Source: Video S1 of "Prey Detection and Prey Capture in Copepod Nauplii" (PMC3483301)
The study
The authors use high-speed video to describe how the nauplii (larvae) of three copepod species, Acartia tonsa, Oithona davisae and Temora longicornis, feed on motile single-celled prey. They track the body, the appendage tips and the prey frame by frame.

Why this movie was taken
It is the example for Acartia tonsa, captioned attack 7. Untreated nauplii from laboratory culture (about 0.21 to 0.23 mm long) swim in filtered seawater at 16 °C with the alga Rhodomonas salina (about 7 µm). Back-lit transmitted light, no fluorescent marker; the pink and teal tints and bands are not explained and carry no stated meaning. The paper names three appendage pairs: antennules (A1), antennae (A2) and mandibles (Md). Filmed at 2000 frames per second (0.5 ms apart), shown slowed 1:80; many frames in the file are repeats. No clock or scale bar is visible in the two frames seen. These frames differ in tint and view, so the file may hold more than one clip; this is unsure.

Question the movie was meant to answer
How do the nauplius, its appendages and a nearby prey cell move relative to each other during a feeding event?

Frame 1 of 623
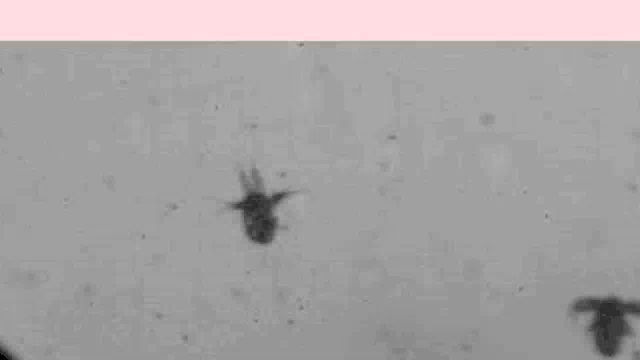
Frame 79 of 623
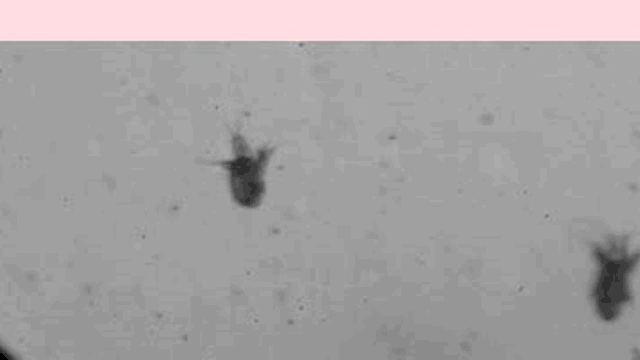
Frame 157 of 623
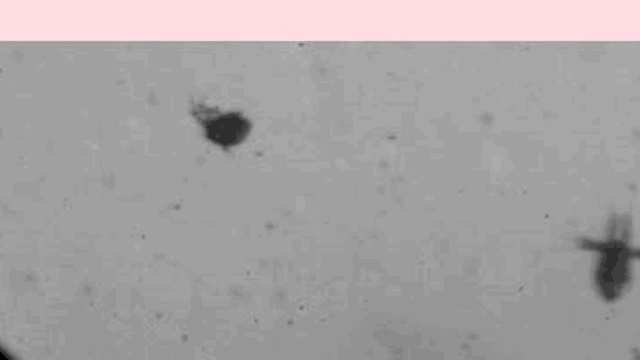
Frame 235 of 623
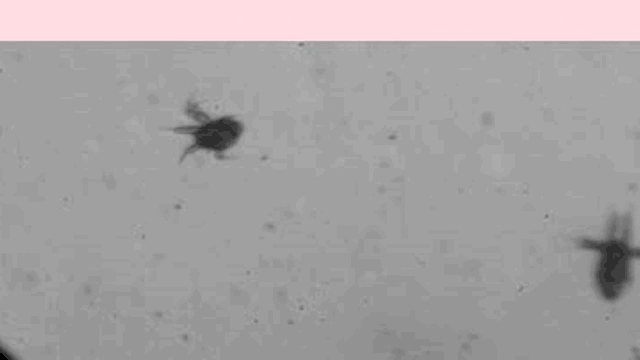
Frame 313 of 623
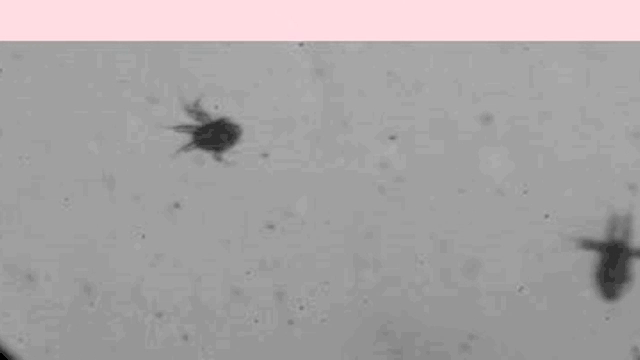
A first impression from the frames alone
A one-sided antennule stroke accompanies a turn away from the prey in the second attack jump. In the frames, only the antennule on the speck's side sweeps back during the second jump, while its partner stays forward. The body begins to turn away from that side and has made about a quarter turn within the next beats. At this scale, unequal thrust on the two sides should turn the body. The inference is that left and right antennules can be recruited separately, so a single stroke could both steer and help pass the prey. This is one event, and out-of-plane tipping or a bump by the cell could contribute.

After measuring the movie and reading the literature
Larval copepod steers with a one-sided antennule stroke
In one filmed attack, a copepod larva swept back only one of its two antennules in its second kick and turned away from that side, a clear single example of steering by uneven left and right strokes, which was already described for this species.

Acartia nauplii attack by kicking with antennae, then antennules. The question is whether this animal used one antennule alone to steer in its second kick. The decisive tests, three-dimensional limb positions and many attacks compared with ordinary jumps, cannot be run here, and the link to prey side came out against the claim.

The observation itself holds, in one of two scoreable kicks of one animal. In the first kick both antennules sweep back nearly as mirror images, with heading at 9 to 12 degrees during the sweep. In the second, the right antennule goes from straight ahead at frame 85 to 54 degrees aside at frame 91 and then folds over the body. The left stays visible and forward, keeping a near-constant direction in the image while the body turns beneath it. Heading climbs from 8 to 34 degrees between frames 85 and 97, away from the stroking side. Turn and sweep begin in the same sampling interval, so their order is unresolved.

Several measurements limit the reading. This stroke accounts for about 26 degrees only. Most of the quarter turn, roughly 64 degrees, comes in the next beat, when the antennules cannot be separated and the shortened outline suggests tilt out of the plane. The right antenna was still sweeping when the left had finished, just as the turn began. Heading also drifted to -4 degrees at the end of the first kick, when folded limbs distort the outline. Which limb caused the turn is therefore inference.

The idea that the stroke helps pass the prey is not supported. Two specks lie near that side and the captured one could not be identified. In the second Acartia clip, seen from the side, the antennules also differ, but the prey-side one stays forward while the other sweeps back. Asymmetry appears in two of two clips, a prey-side stroke in one of two. The Oithona movie shows a turning attack without resolving single antennules; the Temora frames show no jump.

The source paper describes asymmetric power strokes for Oithona attacks but not for Acartia, and plots one trace per limb. The companion paper by the same group states that A. tonsa reorients during the jump by slightly asymmetric strokes. A model paper shows why breaking leg symmetry turns such a swimmer, and cites a study of rotational manoeuvres that I could not read.

This is a clear single example of a known way of steering. What remains new is small: one antennule held back completely for a stroke, seen once.

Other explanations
1. Antenna phase lag does the turning (35-45% that it matters at least as much as the antennule). For: right A2 sweeps through 83-87 after left A2 is done, as the turn starts. Against: left A2's solo part left heading flat, and the turn continues over 89-95 when right A2 is already behind.
2. Projection: the partner antennule strokes out of plane, or the body pitches or rolls (about 15% for the asymmetry itself). For: mask shortens from 54 to 43 px, and only 2D views exist. Against: the left antennule is visible at near-constant direction through 79-99, and the mask is still about 49 px during the stroke.
3. A push by the cell (under 5%): a cell of about 7 um should not turn a body over 200 um long by tens of degrees; cells are seen being displaced by the limbs. Inference from size.
4. Encoding artefact or repeats (under 3%): smooth change over many stored frames.

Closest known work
Nearest: PMC3480368 (opened), same group and species. In A. tonsa 'reorientation takes place during the jump and is accomplished by slightly asymmetric strokes'; T. longicornis and O. davisae make an initial turn by a one-sided backward stroke with countermovement of the opposite limbs. Same: asymmetry used to turn within a jump. Left as new: one A. tonsa antennule held forward for a whole stroke during an attack, seen once.
PMC3483301 (opened): asymmetrical power stroke in Oithona attacks; not stated for Acartia.
PMC8268059 (passages opened): a model where broken symmetry between two legs gives rotation; cites Niimoto et al. 2020, 'Rotational maneuvers of copepod nauplii at low Reynolds number' (Fluids), as a high-speed video study of yaw, pitch and roll. That paper was not found and not read; it may already contain this case.
PMC11567967 (Euchaeta turning; listing only, not opened).

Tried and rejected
Automatic speck tracking failed (tracks jumped onto body or limb), so prey identity rests on viewing; at least two specks lie near that side, one ahead and one to the right, and I could not establish which is captured. The first segmentation of the second clip picked up the tinted band and was discarded; a texture-based one includes limbs, so it is only indicative: tilt falls from about 30-36 deg (435-439) to about 14 deg (447), the direction expected if the away-side antennule strokes, but limb recovery could give the same. Real time per file frame in the first clip could not be fixed, so no angular speed is given.

